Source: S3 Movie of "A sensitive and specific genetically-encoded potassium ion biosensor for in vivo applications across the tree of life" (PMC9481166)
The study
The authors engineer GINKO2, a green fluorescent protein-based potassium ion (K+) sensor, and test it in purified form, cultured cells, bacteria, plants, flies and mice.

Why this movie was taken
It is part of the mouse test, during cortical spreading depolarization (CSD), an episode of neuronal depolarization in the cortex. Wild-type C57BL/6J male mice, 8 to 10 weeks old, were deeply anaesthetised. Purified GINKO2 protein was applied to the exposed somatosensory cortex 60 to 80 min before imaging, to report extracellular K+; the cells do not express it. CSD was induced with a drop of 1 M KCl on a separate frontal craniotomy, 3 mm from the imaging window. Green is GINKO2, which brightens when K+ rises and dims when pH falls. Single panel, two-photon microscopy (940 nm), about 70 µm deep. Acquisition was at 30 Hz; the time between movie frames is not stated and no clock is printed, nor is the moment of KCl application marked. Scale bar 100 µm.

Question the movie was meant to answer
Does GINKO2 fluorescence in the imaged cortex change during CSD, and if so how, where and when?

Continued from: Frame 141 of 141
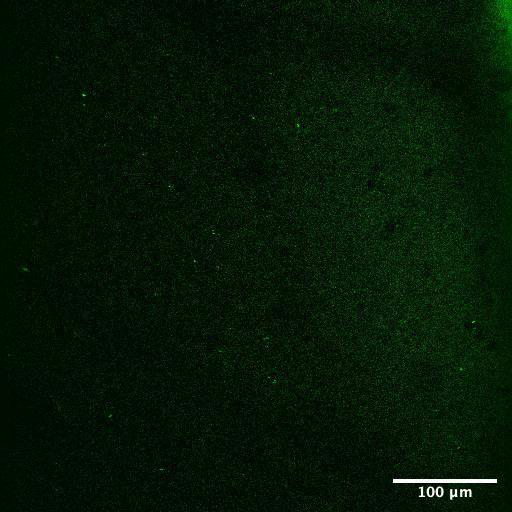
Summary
Extracellular K+ in cortex is normally held near 3 mM by Na+/K+-ATPase and astrocytes. In CSD, depolarized neurons release K+ and glutamate that recruit their neighbours. From frame 1 to about 40, extracellular GINKO2 was faint and steady. It rose from frame 41 in the corner of the less-loaded side nearest the dark strip, and a single, nearly straight front then crossed the entire field diagonally at about 25 µm per frame, reaching the near corner at about frames 64–67. The earliest tissue was already dimming by frames 50–54. Each patch rose within a few frames and lost half its rise about 16–39 frames later. Tissue regained its resting level between about frames 97 and 120, roughly in the order of the wave, then slipped below it. There was no second wave.

Fast local recruitment and slow decline fit regenerative K+ release followed by pumping and astrocyte uptake. At the 3.6–4.4 mm/min reported in mice (PMC9045477), one frame would be about 0.35–0.43 s and frames 50–141 about 32–39 s; the movie itself gives no clock.

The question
Yes: GINKO2 fluorescence changes during the expected CSD. It rises from about frame 41, sweeps the whole field as a broad band (frames 41–67), and declines to about 5–11% below rest over most of the field by frames 131–141. The less-loaded side looks weak only in absolute terms; across the field the rise scales closely with the resting signal.

The movie answers clearly whether and where the signal changes, and in what order. It answers when only in frames, because neither the frame interval nor the KCl application is marked. It answers only partly for K+: pH, light scatter and sensor loss are uncontrolled, and no electrical recording confirms depolarization.

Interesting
1. Tissue shift with the wave. As the front passes (frames 49–66) the tissue slides about 2 µm, several specks vanish and dark profiles sharpen. The specks largely return by the end, but about 2 µm of sideways displacement remains. Swelling or vascular changes may displace the tissue. Confident of the shift, unsure of its cause. Test: fast z-stacks with labelled cells and vessels.

2. Late undershoot. Most tissue ends below its starting signal, several times more than the slow drift at rest predicts. Lingering acid, a K+ undershoot, sensor loss or the changed focal plane could explain it. Confident of the dimming, unsure of its cause. Test: K+ and pH microelectrodes, a K+-insensitive control protein, and longer recording.

3. Uneven recovery. The less-loaded side loses half its rise in about 30–39 frames over much of its area, against about 16–20 toward the better-loaded margin, though neighbouring tissue was recruited in smooth sequence. The bright corner beyond the strip takes about 54 frames and still ends about 30% above rest, without display saturation. Sensor pooled near the surface or a vessel, away from cells that take up K+, might see slower clearance; depth or pH could differ instead. Confident of the difference, low confidence in the cause. Test: depth-resolved imaging with labelled vessels and a pH sensor.

